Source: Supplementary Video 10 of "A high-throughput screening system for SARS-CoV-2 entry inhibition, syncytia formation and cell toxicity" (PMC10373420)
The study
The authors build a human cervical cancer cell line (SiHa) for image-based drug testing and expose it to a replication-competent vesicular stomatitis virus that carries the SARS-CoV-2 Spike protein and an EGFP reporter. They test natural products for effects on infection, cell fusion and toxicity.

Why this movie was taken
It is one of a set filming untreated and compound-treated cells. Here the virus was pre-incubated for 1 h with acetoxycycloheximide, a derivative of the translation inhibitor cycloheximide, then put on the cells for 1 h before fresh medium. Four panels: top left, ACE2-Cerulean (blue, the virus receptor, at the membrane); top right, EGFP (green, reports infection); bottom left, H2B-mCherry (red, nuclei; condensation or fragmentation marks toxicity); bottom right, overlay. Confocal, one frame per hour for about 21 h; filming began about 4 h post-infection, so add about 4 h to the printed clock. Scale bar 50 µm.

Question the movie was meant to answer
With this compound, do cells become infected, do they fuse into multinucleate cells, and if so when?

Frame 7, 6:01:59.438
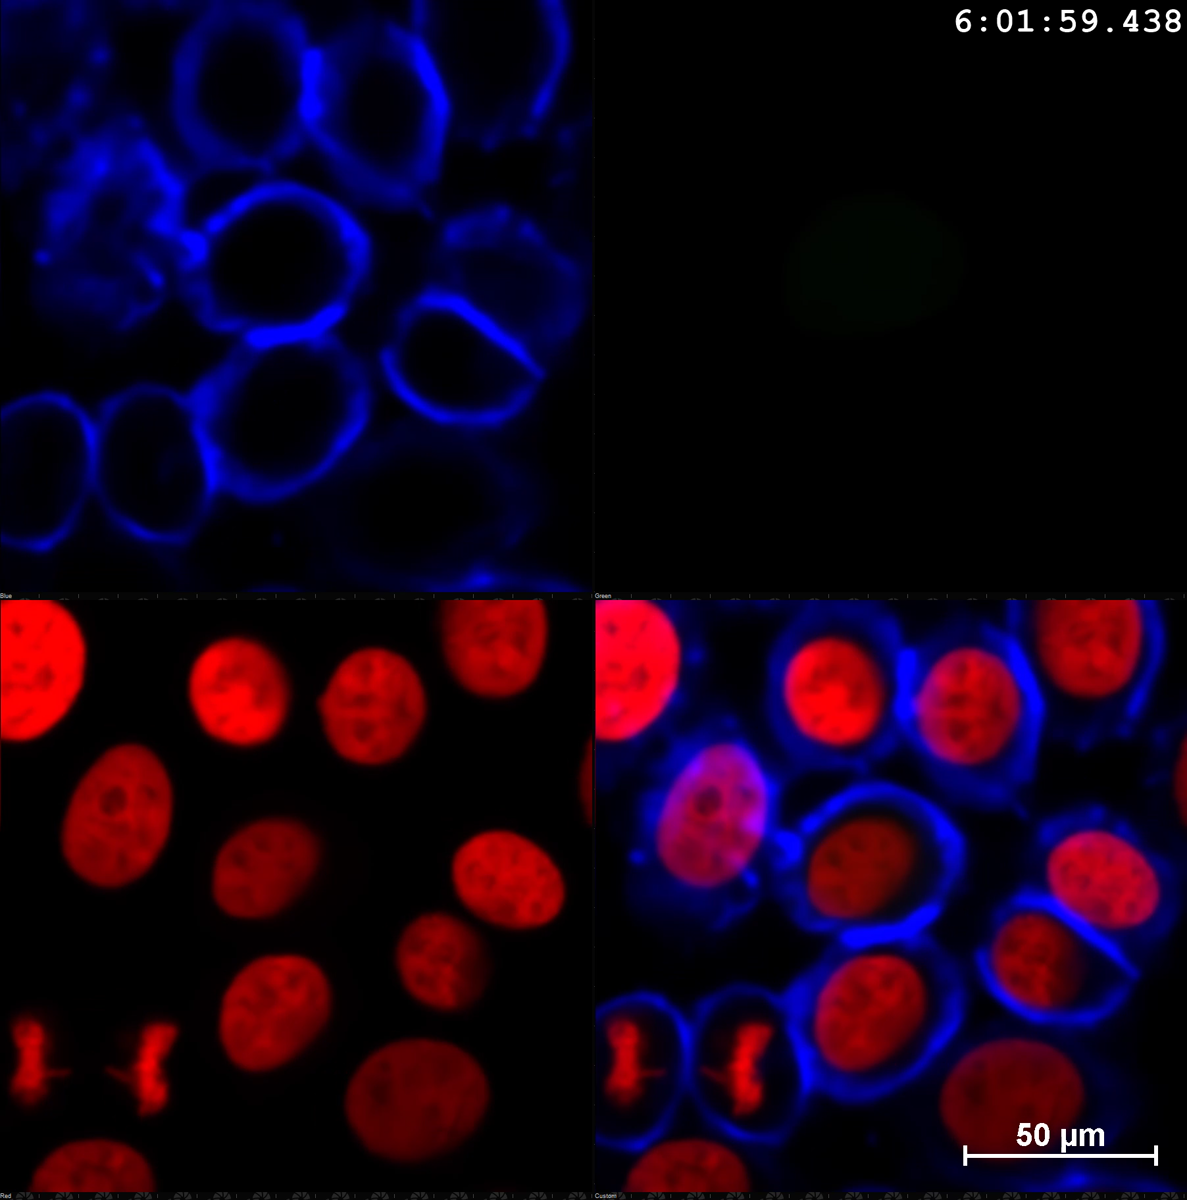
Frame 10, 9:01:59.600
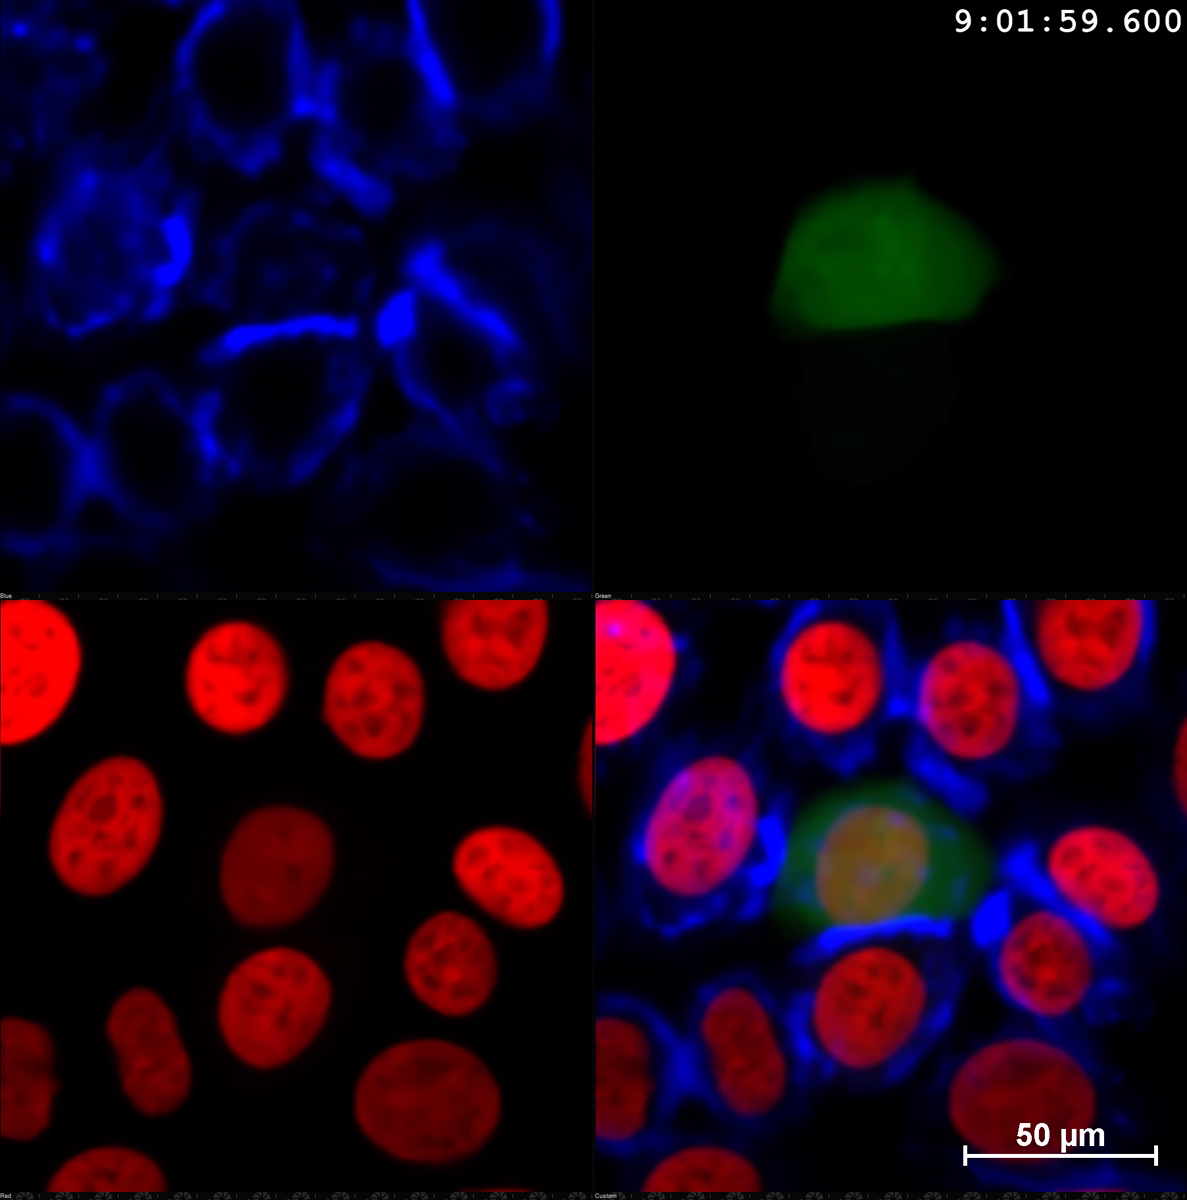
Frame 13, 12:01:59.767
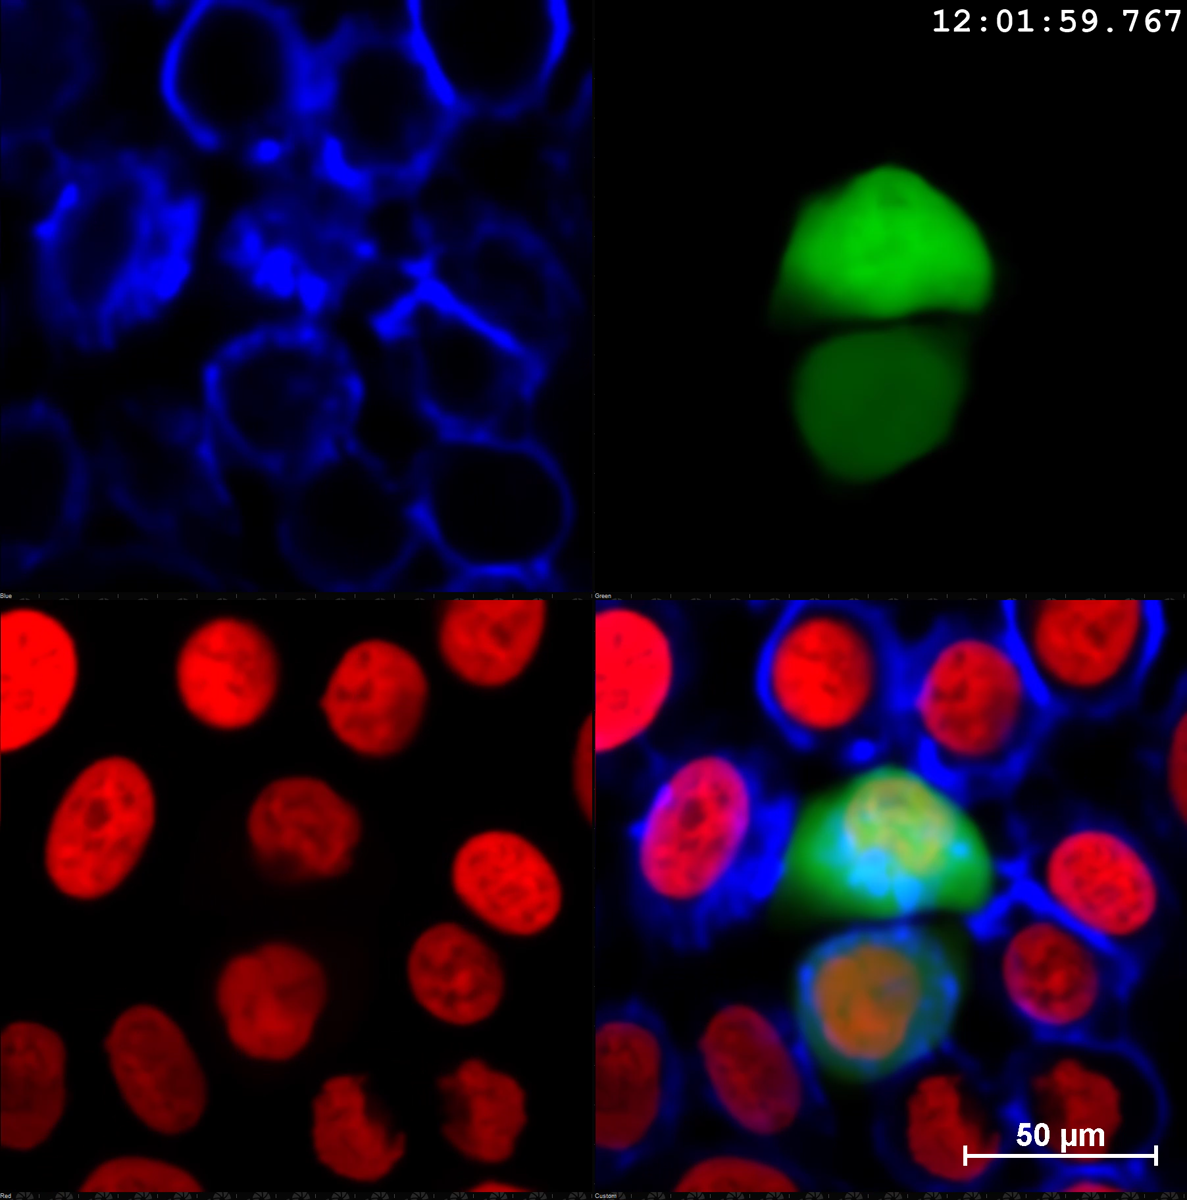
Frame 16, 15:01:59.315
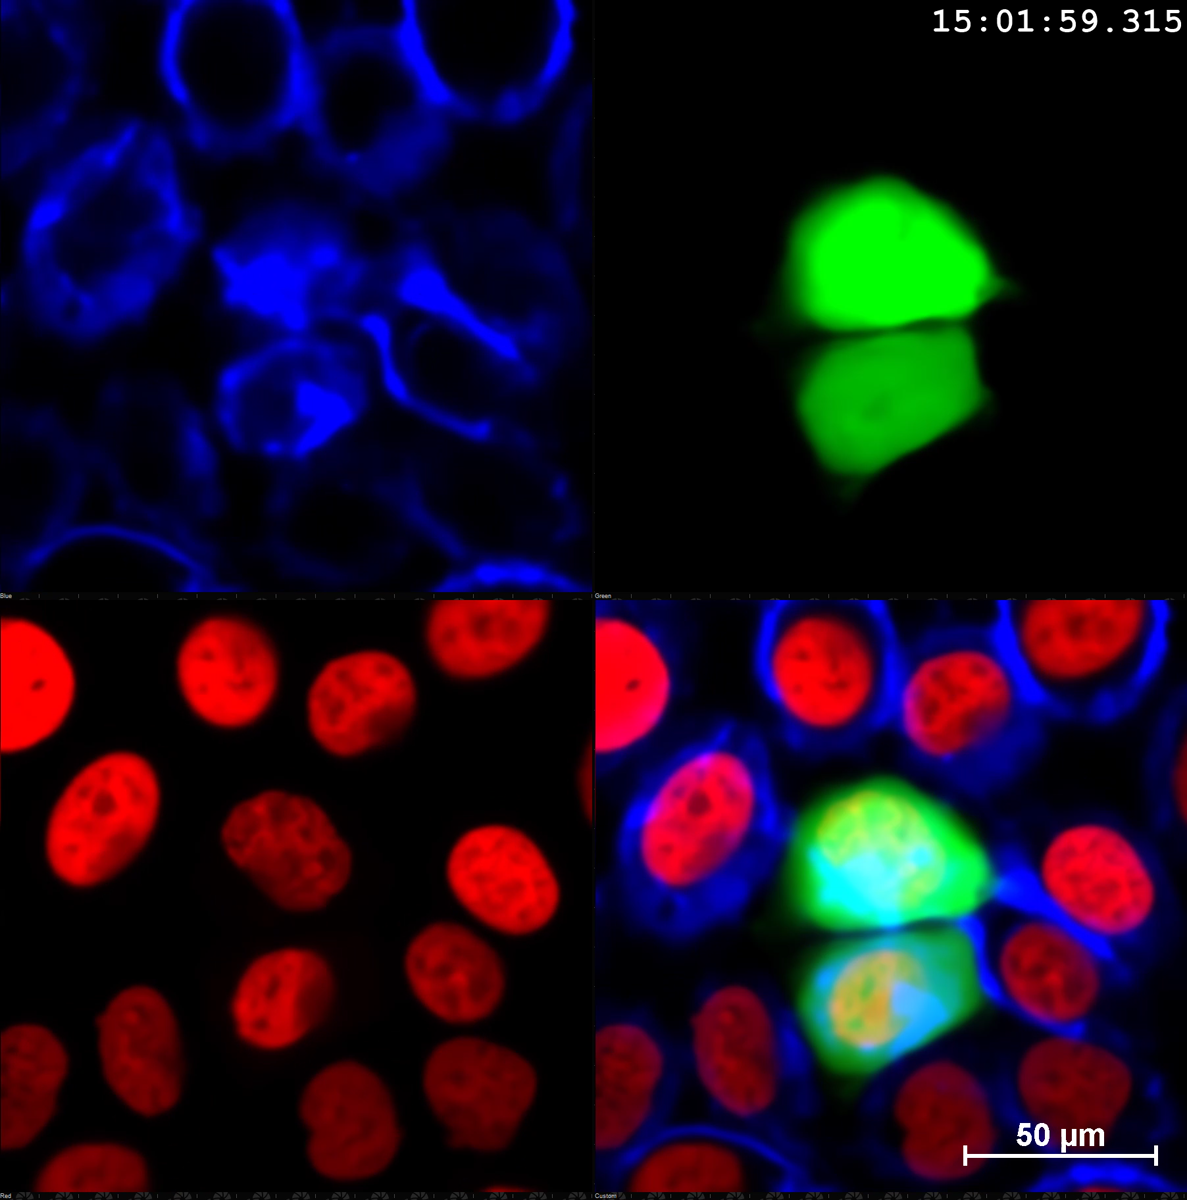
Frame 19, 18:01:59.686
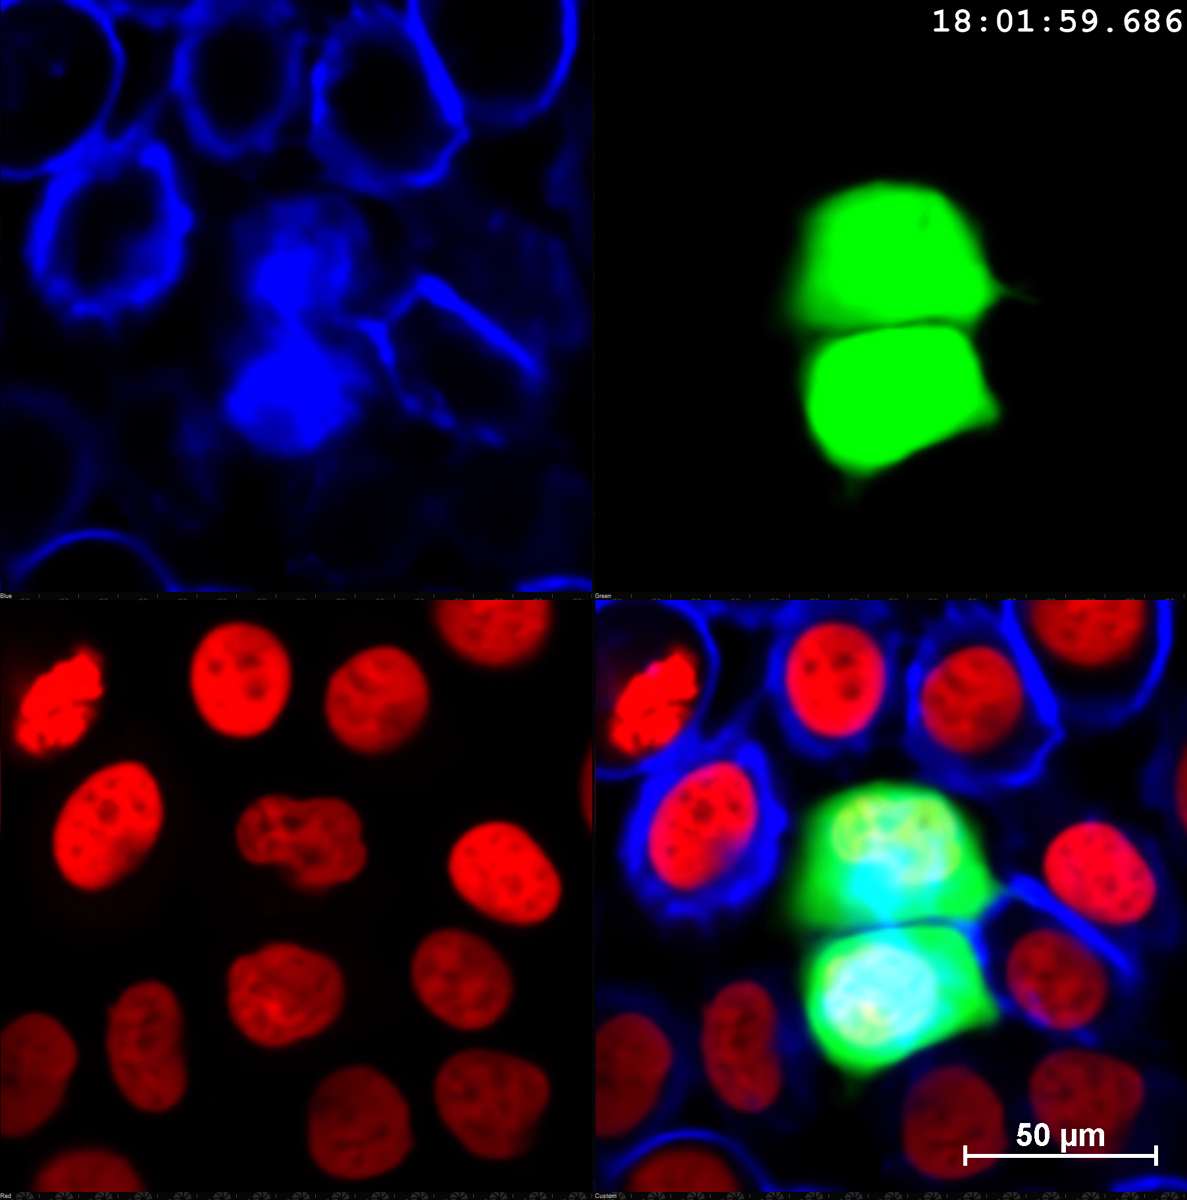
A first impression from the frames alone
The two infected cells lose rim ACE2 by different routes, and the upper cell refills with ACE2 as the shared contact band disappears. Seen: the upper cell's own ACE2 falls to faint puncta by frames 9-10, while EGFP is still modest. A thick ACE2 band persists on the contact with the lower cell to frame 11, shrinks to a narrow bridge in frame 12 and is gone by about frame 14. Over frames 12-14 coarse ACE2 clumps build up in the upper cell on the contact side. The lower cell does not pass through an empty phase: at frame 13, with EGFP near the upper cell's frame-10 level, it still has a rim, and its inner mass forms at frames 14-16 while much of the rim remains. Inference: self-trapping by newly made Spike explains the lower cell well, but the upper cell may have taken in receptor from its neighbour (trans-endocytosis or trogocytosis by Spike-bearing membrane). That would make an infected cell a sink for neighbours' ACE2, possibly limiting both fusion and reinfection. Renewed synthesis or return of the cell's own ACE2 into the section are simpler alternatives.

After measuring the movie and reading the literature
Infected cells pile up receptor; theft unproven
In two touching infected cells the virus receptor builds up inside each cell as infection proceeds, but the film cannot show that the first cell took receptor from its neighbour, and the earlier loss at its edge is not clearly larger than focus changes in uninfected cells.

What could not be shown comes first. The proposal that an infected cell drew in its neighbour's ACE2 needs the two cells' receptors to be told apart, and both carry the same tag. It also needs a true loss in the upper cell, and that test came out against it: its far rim falls to a third (101 to 33), but 2 of 5 uninfected neighbours fall almost as far, to about 40%. Spread or a shifted optical section may explain much of the 'empty' phase.

What is seen, in one contact between two cells, is this. A thick ACE2 band persists to frame 11, narrows to a bridge at frame 12 and is gone as a band by about frames 13-14. Clumps then appear on the contact side of the upper cell. EGFP spill is too weak to make them. Both cells (2 of 2) end with ACE2 massed inside. The lower cell's late 'rim' retreats from 8 to 25 px inside the EGFP edge, ending beside the nucleus, so it is probably not surface receptor and the two routes differ less than described.

The visible budget does not favour transfer as the main source. The upper cell gains 1,495k units by frame 14, the band box loses at most 278k, and the lower cell gains too. The band is clipped and early haze may be out-of-focus light, so this is a lean, not a proof.

Other movies: internal ACE2 comes to exceed edge ACE2 in 3 of 4 infected movies (2, 8, 9) but not in Video 4, the untreated control, where EGFP is dim. None, by eye, shows the full sequence. In Video 2, 2 of 2 measured neighbours of one infected cell form an ACE2 clump lying outside that cell's EGFP outline, before they turn green. That fits receptor moving into the ACE2 cell, but my first sums excluded EGFP-bright pixels and could not have seen the reverse.

I favour own-receptor build-up through Spike trapping with contact gathering, about 55%; section or shape change explaining most of the emptying is about 30%; transfer as main cause is about 10%. Spike was not imaged, so the mechanism is inferred. The nearest paper opened, PMC10816870, reports same-cell Spike capture of ACE2 with degradation; PMC8104966 reports contact clusters retracting into the ACE2 cell. In the source paper I found no mention of the redistribution in the passages searched or in Figs 1, 2, 3, 10, S5 and S7. What is left as new is small.

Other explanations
R1. Transfer of the neighbour's ACE2 into the upper cell, as the main cause: about 10%. For: bridge at f12, contact-side clumps, band gone by about f13-14. Against: visible budget and timing. In Video 2, 2 of 2 neighbours measured show the clump over the EGFP-negative neighbour rather than inside the infected cell's EGFP outline (A from f9, though at f8 it straddles the edge; B f11-12). Caution: the sums in a check excluded EGFP-bright pixels, so they could not have counted transfer into the infected cell, whose own blue rises 156->240 over f9-12.
R2. Section, focus or shape change explains the emptying at f8-10: about 30% that it explains most of the emptying and return, and I cannot exclude it. For: 2 of 5 uninfected neighbours dip nearly as far; many rims dim at f8; flat in-mask sum. Against: late clumped masses are not seen in uninfected cells.
R3. Early leak or partial fusion at f11-14: under 5%. For: lower EGFP rises from f11. Against: a cleft stays visible to f18-19 and EGFP stays unequal (142 v 40 at f12).
R4. EGFP spill: under 5% for clumps; may add haze.

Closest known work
Nearest: PMC10816870 (opened, passages). Spike and ACE2 made in the same cell interact, co-localise in speckles, and ACE2 is degraded by the endocytic-lysosomal route. Same: own-cell capture of ACE2. Differs: protein falls there; tagged signal rises inside here.
PMC8104966 (opened, passages): Spike-ACE2 contact clusters precede fusion and in most examples a Spike cluster retracts into the ACE2 cell. Same: contact band. Differs: direction is into the ACE2 cell, as in Video 2, opposite to the stage-1 proposal.
PMC10507024 (opened, passages): Spike gathers ACE2 into super-clusters at contacts; no uptake by the Spike cell in passages read.
PMC9779352 (opened, passages): Spike in the Golgi; indirect only.
PMC9353388 (abstract only): exosomes carry ACE2 to other cells; different route.
Searches for transfer of ACE2 into Spike cells returned no direct report; titles/abstracts only. Left as new: only the hour-by-hour order in one pair of infected cells, and the unlabelled possibility of transfer.

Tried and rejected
Withdrawn: my first claim that focus change was too small; the same-measure test shows 2 of 5 uninfected neighbours dip nearly as far. Watershed nuclei merged or split (areas 2.6k-11k), so its sums are unused and its rim means carry that error; the budget uses EGFP masks. The lower-cell mask failed at f8-9 (5-6.5k px), so its sums start at f10. EGFP spill, drift and panel misalignment rejected as causes of the clumps. In Video 2, clump A's sum falls 208k->90k at f12-13, unexplained. A third Video 2 neighbour was not measured. Videos 1, 5, 6 and 7 were not opened.

